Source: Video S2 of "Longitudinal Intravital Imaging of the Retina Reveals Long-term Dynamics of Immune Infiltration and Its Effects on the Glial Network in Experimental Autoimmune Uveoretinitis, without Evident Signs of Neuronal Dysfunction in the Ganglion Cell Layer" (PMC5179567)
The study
The authors built a two-photon microscope setup to image the retina of living, isoflurane-anaesthetised mice repeatedly through the pupil. They use it to follow immune cells, microglia and neuronal calcium during experimental autoimmune uveoretinitis (EAU), an autoimmune eye inflammation induced by immunizing mice with a retinal protein peptide (IRBP 1–20).

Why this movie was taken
It is a short time-lapse of a CD4 eYFP reporter mouse with EAU, 21 days after immunization (classed as peak of disease). CD4+ T cells are green (eYFP). Blue is autofluorescence, mainly from retinol in the retinal pigment epithelium, used for orientation; the paper says blood vessels and the optic nerve head do not fluoresce and appear as shadows. Single panel. Volumes of 1,400 × 1,400 × 300 µm (z-step 6 µm) were taken every minute; the printed clock runs from 0 to 19 min. Scale bar 300 µm.

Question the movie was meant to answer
How do CD4+ T cells in the inflamed retina behave over about 20 min: do they change position, how much, and with any preferred direction relative to the optic nerve head?

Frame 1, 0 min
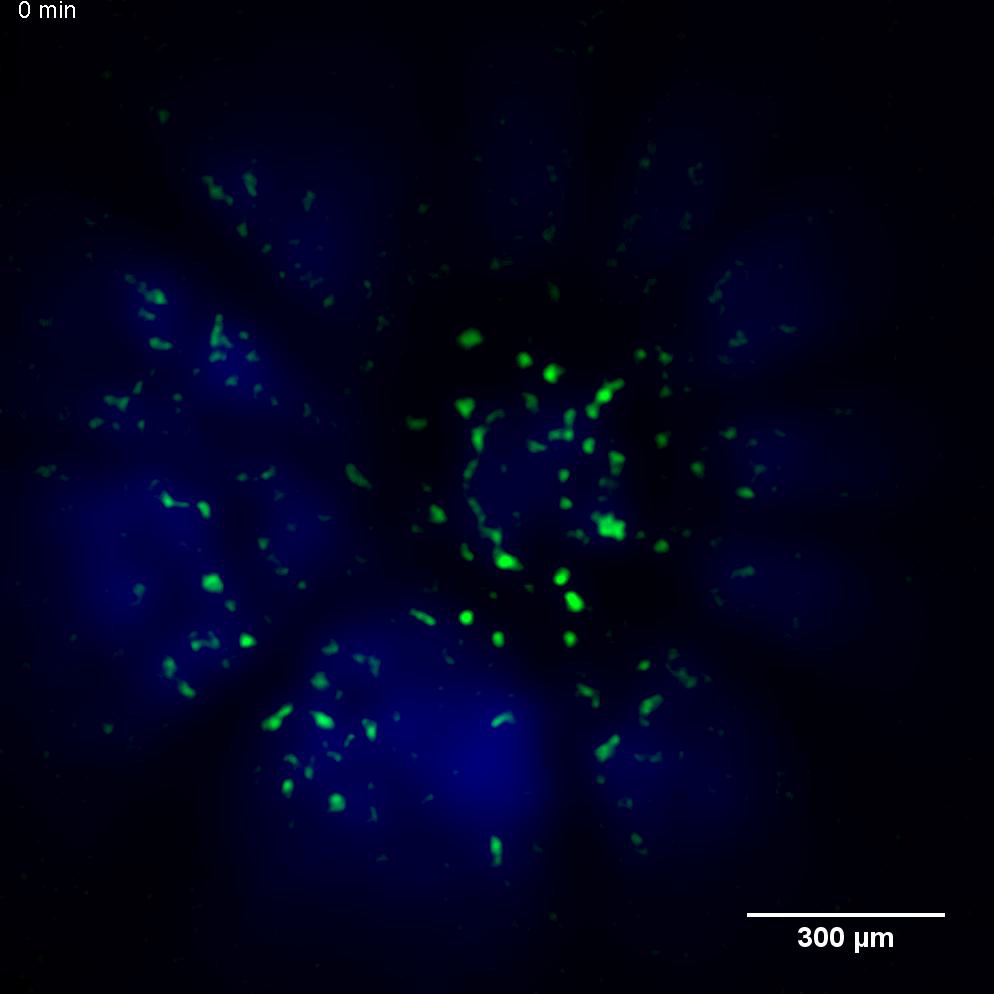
The retina is normally almost free of T cells, because tight junctions between vessel endothelial cells and between pigment epithelial cells form the blood–retina barrier. In EAU, immunization primes CD4+ T cells against IRBP, a protein found around the photoreceptors. From other work, these cells cross inflamed retinal vessels, are reactivated by antigen-presenting cells and release cytokines that recruit further leukocytes.

At day 21 the barrier has evidently been passed on a large scale: well over a hundred eYFP profiles lie scattered across the tissue. They are densest in and around the optic nerve head, the dark central region from which vessel shadows radiate between sectors of retinol autofluorescence. A curved string of cells there may follow a vessel wall, a common site of infiltration in uveitis, but depth is not resolved here. The bright irregular mass beside it, about 40 µm across, is too large for one lymphocyte and is probably a cluster. Sparse, dim cells at the edge may partly reflect weaker signal there.

Some cells are rounded and others elongated or bent, as crawling T cells often are, but one frame cannot show movement. The following minutes test whether they stay put or migrate, and whether toward the nerve head, away from it or randomly.

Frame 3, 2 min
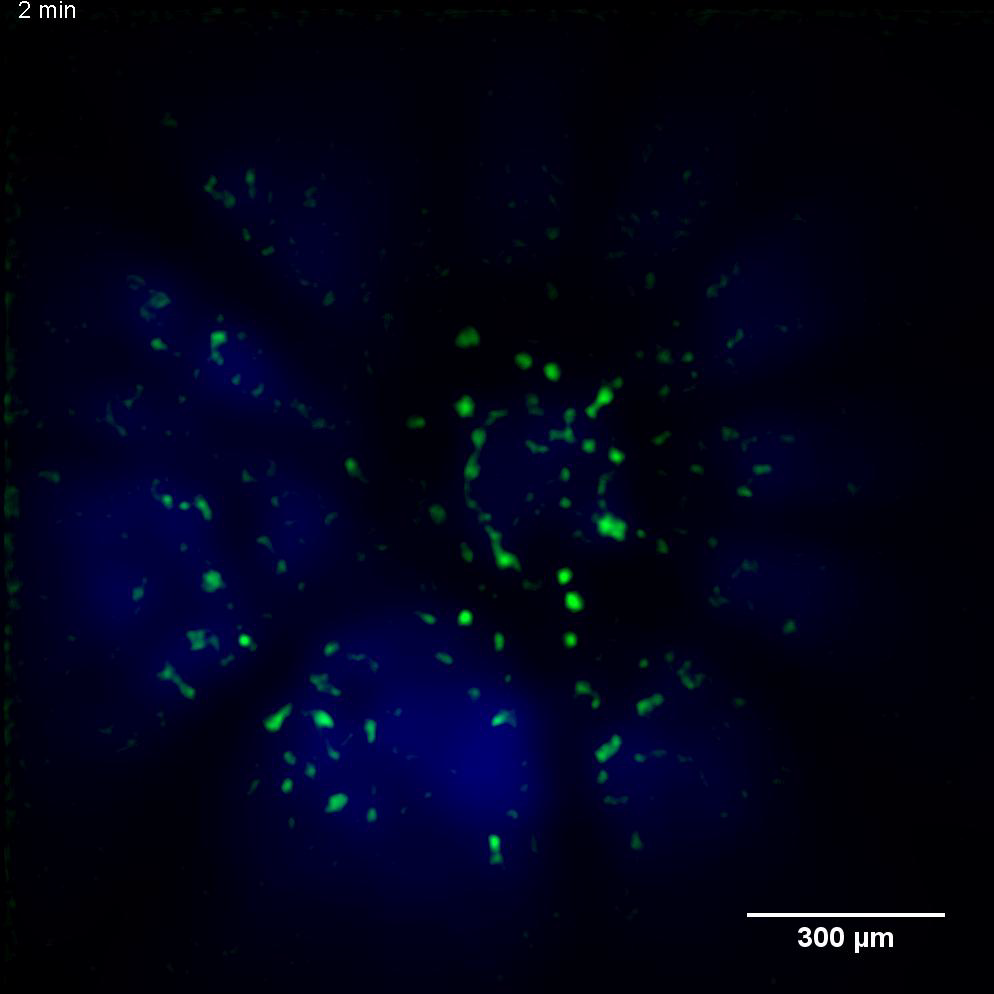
Most of the infiltrating CD4+ T cells hold their position over these two minutes, while some remodel their shape. The rounded cells in and around the optic nerve head stay within about 5 µm of where they were, and the curved string and the large cluster persist. Cells carried in flowing blood would not stay put like this, so these are probably adherent to vessel walls or lodged in tissue. T cells crawling through lymph nodes average more than 10 µm per minute [PMC4865483], and effector T cells in the meninges of mice with spinal cord autoimmunity about 4–5 µm per minute [PMC6813462]. The arrest could reflect integrin adhesion or a stop signal after antigen recognition, but neither is measured here.

Outside the nerve head, a rod-shaped cell gathers into a rounded body with a thin tail. Its bulk shifts only about 6 µm along its own long axis, which lies mostly across the line to the nerve head. This fits actomyosin-driven contraction without crawling, and one cell does not establish a direction. Dim peripheral profiles change too much between scans to follow reliably.

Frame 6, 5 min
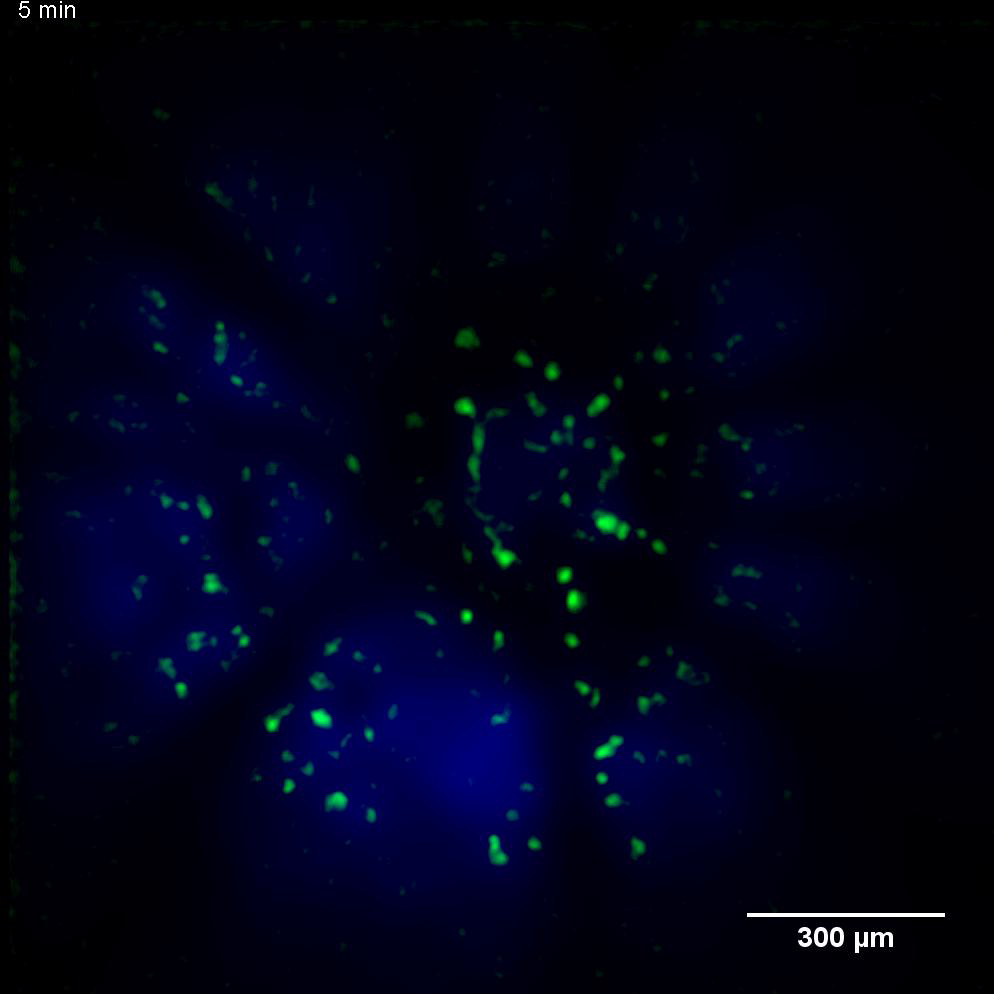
Most infiltrating CD4+ T cells stay anchored while continuing to change shape. Around the optic nerve head, the rounded cells remain within a few micrometres of their earlier positions over three minutes, which strengthens the case for adhesion or lodging rather than a brief pause. Along the curved string, the cells redistribute into elongated segments and gaps without leaving the line, as cells confined along a vessel wall might.

In the lower retina, T-cell bodies that were faint or barely visible at 2 min are bright by 5 min, one of them switching on between 2 and 3 min, while the pigment epithelium glow there hardly changes. They rise in place rather than walking in from the side, so movement up or down into the imaged depth is likely.

The large bright mass resolves into a big rounded body and a smaller one beside it, supporting the earlier reading of a cluster, although a changed view in depth could do the same. Farther out, one elongated cell concentrates its bulk at the end away from the nerve head and keeps a tail behind it, shifting roughly 10 µm at most. A close neighbour withdraws its tail and rounds up in place. Cortical actomyosin probably drives both changes, but without sustained traction they yield little travel. No shared direction is evident.

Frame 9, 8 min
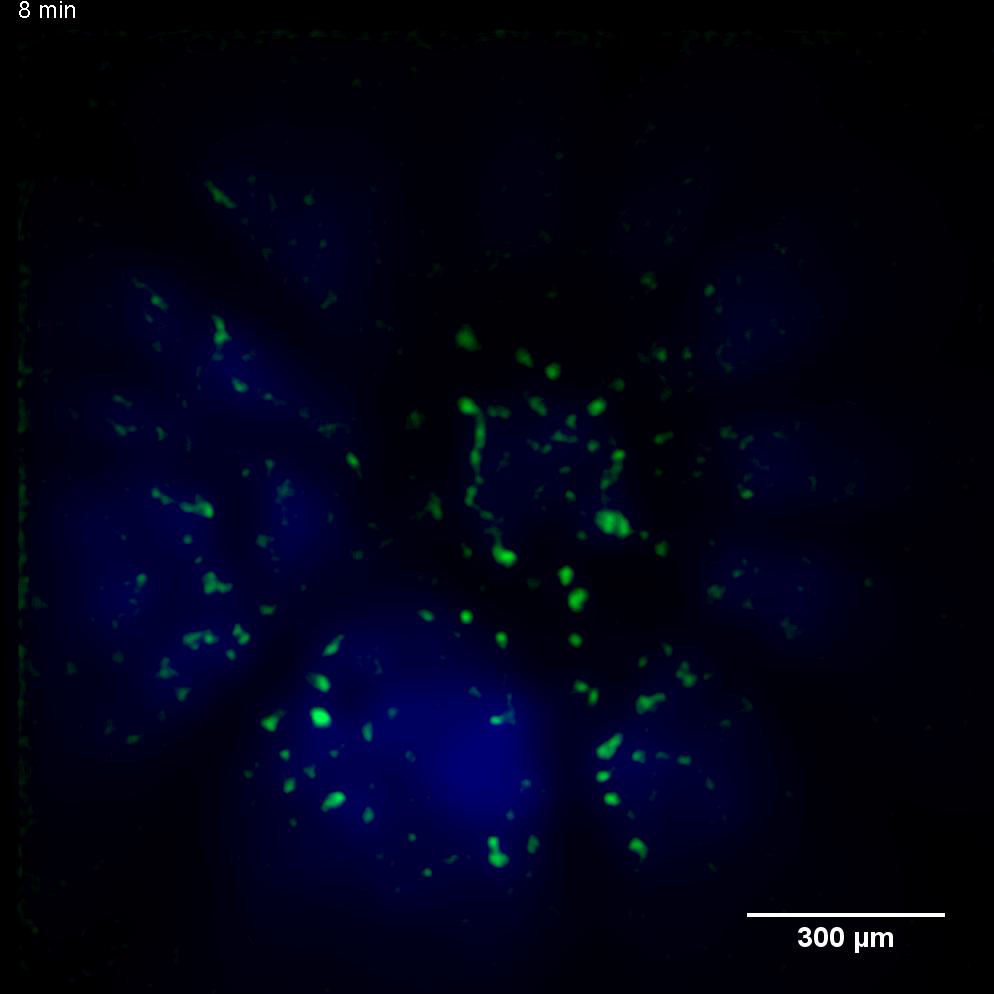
The infiltrating CD4+ T cells still trade shape for shape rather than travelling. Rounded cells in and around the optic nerve head remain within a few micrometres of their positions at 5 min, so arrest now outlasts several rounds of remodelling in their neighbours. Farther out, one tailed cell bends and then contracts into a compact wedge, while another swings its long axis around and trails a thin extension away from the nerve head. Both bodies stay nearly in place. This looks like probing by actin-driven protrusions around a held body, although shifting neighbours could contribute.

At the upper end of the curved string, a rounded cell that had stood apart stretches toward the line and by 7 min is continuous with it, so the string is still gaining contacts. The dim side branch there, present since the start, now meets it in a fork. Lower down, segments join into a longer stretch and then separate into beads. Cells may be sliding along a shared track, but individuals cannot be followed there. The large mass regains a single outline with faint furrows inside it, so its earlier split was not a lasting separation; closely apposed cells remain likely. No common direction emerges.

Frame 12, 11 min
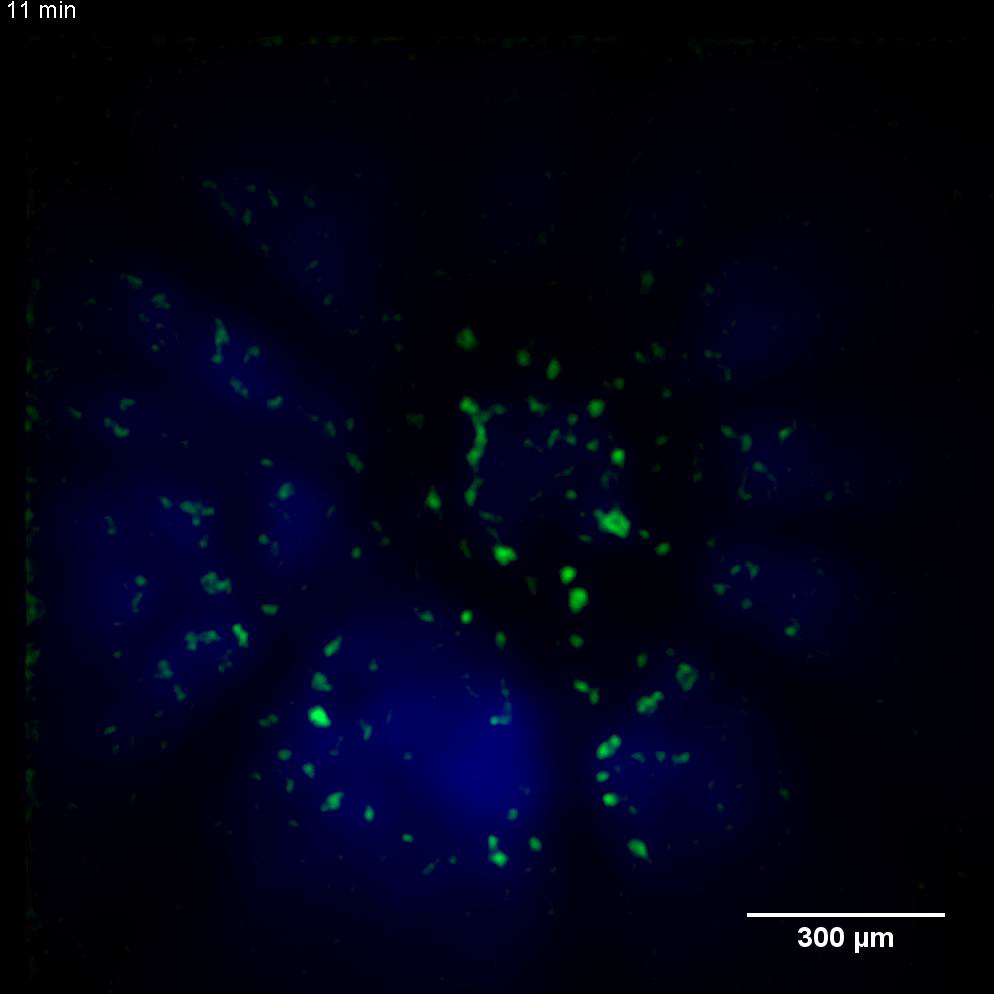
The infiltrating CD4+ T cells continue to reshape around held positions, and 11 minutes have now passed without clear long-range travel in the cells bright enough to follow. The rounded cells in and around the optic nerve head stay within a few micrometres. Only a slow shared creep of about 5 µm since the start remains there, more likely residual eye motion than migration.

Just above the large cluster, an elongated profile gives way by 11 min to a compact round body at its end farther from the cluster. A cell drawing in its rear is one explanation, although the dim other end may be a separate cell that moved out of view. Beyond the nerve head, the tailed cell that had contracted into a wedge stretches into two lobes and loses about two-thirds of its peak brightness. Its more stable neighbours argue against bleaching, so it may be sinking out of the imaged depth. At the upper end of the curved string, the newly joined cell elongates and stays continuous with the line. The large cluster develops a ragged outline, consistent with protrusions or cells rearranging at its edge. These changes have no common orientation toward or away from the nerve head.

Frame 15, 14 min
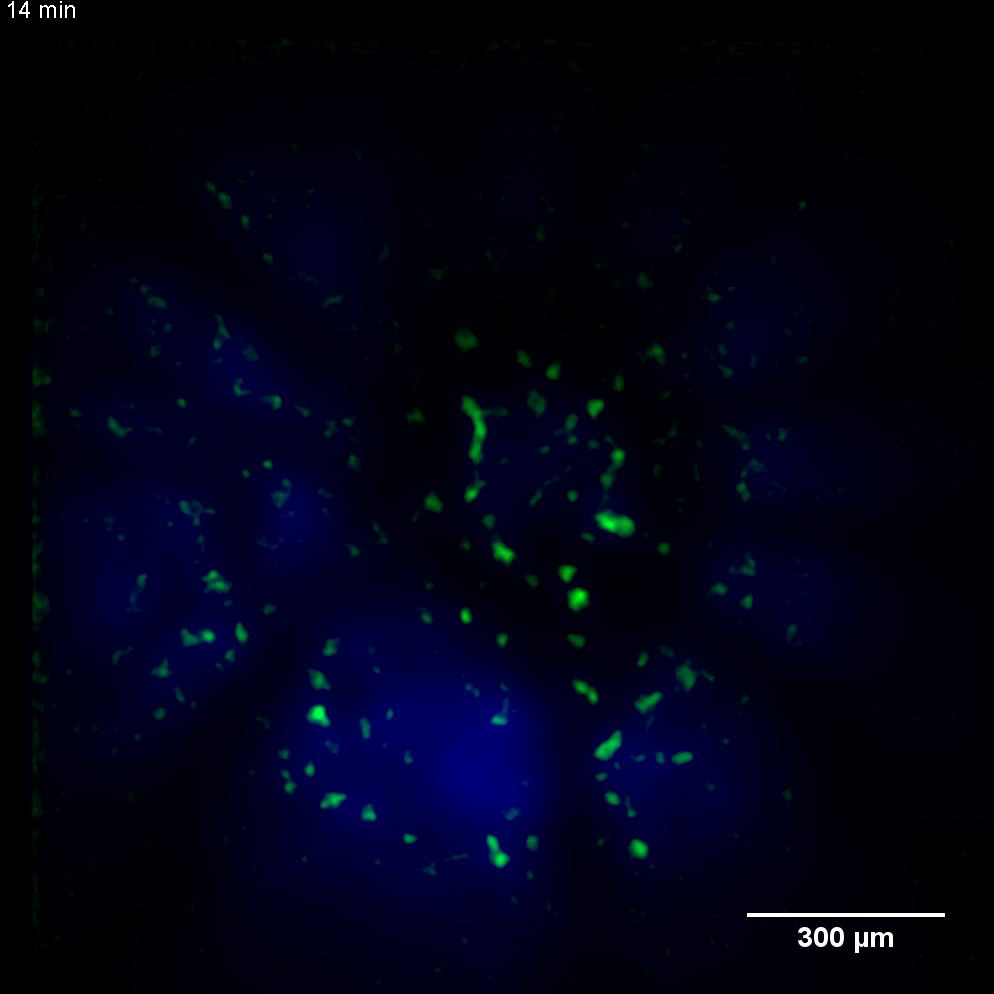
The infiltrating CD4+ T cells still show local rearrangement without net travel, now over 14 minutes. Rounded cells in and around the optic nerve head hold within a few micrometres.

Between the large cluster and the round cell above it, the dim second part returns at 12 min, joined to the round cell by a neck, and by 14 min a thin strand points from it toward the cluster. The return could be a tail extended again or a separate cell coming back into view. The strand may be a probing protrusion; contact is unresolved. The cluster itself settles into two abutting lobes, consistent with several T cells shifting against one another.

Beyond the nerve head, the cell that had dimmed into two lobes fades almost to background by 14 min, while the bright cell beside it stays put. It has probably left the imaged depth, since no profile walks away from the spot, although loss of signal is also possible. Along the curved string, a gap opens between the upper stretch and a lower bead, and the cell that joined the upper end shifts its bulk roughly 10–15 µm into the line, toward the nerve-head centre. None of the other changes share that direction.

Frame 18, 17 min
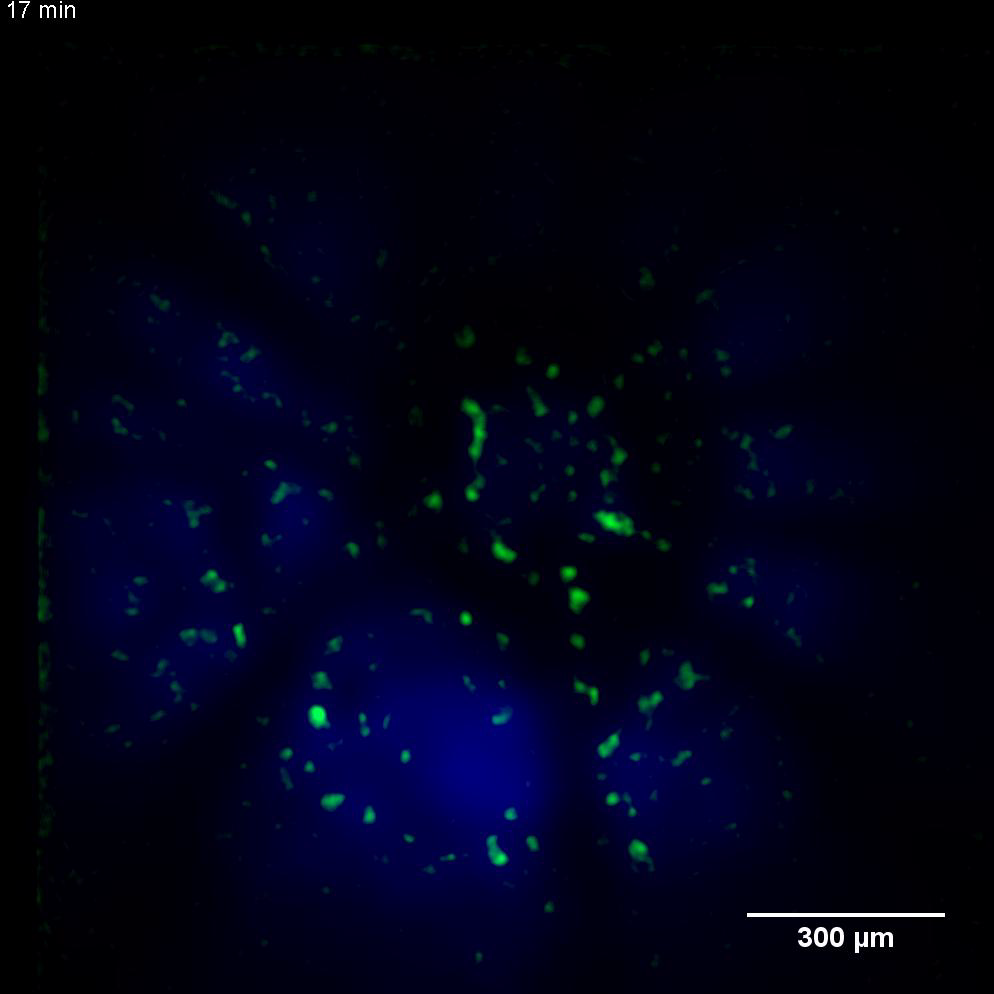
The infiltrating CD4+ T cells keep probing from fixed positions: after 17 minutes, the trackable cells still show no sustained migration. The rounded pair below the large cluster, and its neighbours around the optic nerve head, again stay within a few micrometres.

Beyond the nerve head, a cell that had rounded up by 14 min puts out a thin process pointing away from the nerve head again, clear at 16 min, and bears a second by 17 min, but its body does not follow. It had trailed a tail on the same side between 8 and 12 min, so it extends and retracts repeatedly toward one side without productive crawling. Nearby, an elongated cell tilts its long axis in place. A straight profile closer to the nerve head narrows at its middle by 15 min and remains two joined lobes, so it is either one constricted cell or two touching cells.

The large cluster merges its two lobes into a tapered mass. At 17 min a small body shows again in the gap between the cluster and a small, stationary cell. A similar body came and went there up to 11 min, so a repeated protrusion or a small cell moving through depth fits better than a first contact. Cells along the curved string nearly bridge the gap again, so that opening was transient.

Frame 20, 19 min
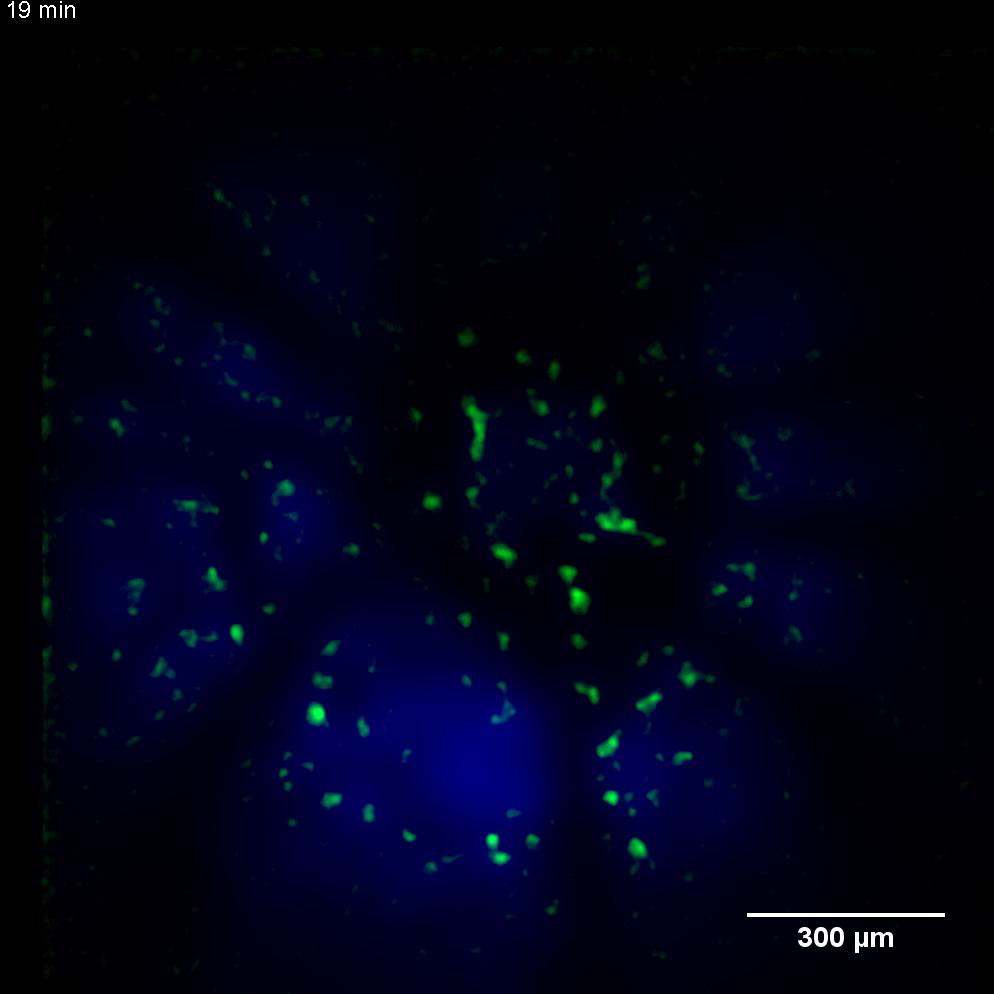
The infiltrating CD4+ T cells end the recording as they began it, active in shape but largely fixed in place. The rounded pair below the large cluster and its neighbours around the optic nerve head again stay within a few micrometres.

Beyond the nerve head, an elongated body narrows at 18 min and resolves into two rounded bodies by 19 min. The same profile had shown two lobes at several earlier times, so two touching T cells that repeatedly ease apart and press together are likelier than a new division. The cell with two processes pointing away from the nerve head still bears both at 18 min; by 19 min their stalks are lost but two dim ends remain, its body unmoved.

The small neighbour of the large cluster elongates toward it at 18 min and shifts several micrometres closer by 19 min, when a continuous bridge joins them. The bridge may therefore come from the neighbour, the cluster or both. The curved string keeps its thick upper stretch, and the dim side branch at its upper end shortens.

Across 19 minutes, trackable cells show no preferred direction relative to the nerve head. Probably adhesion or antigen contacts hold them, but slow drift, movement in depth and migration by dim cells remain untested.

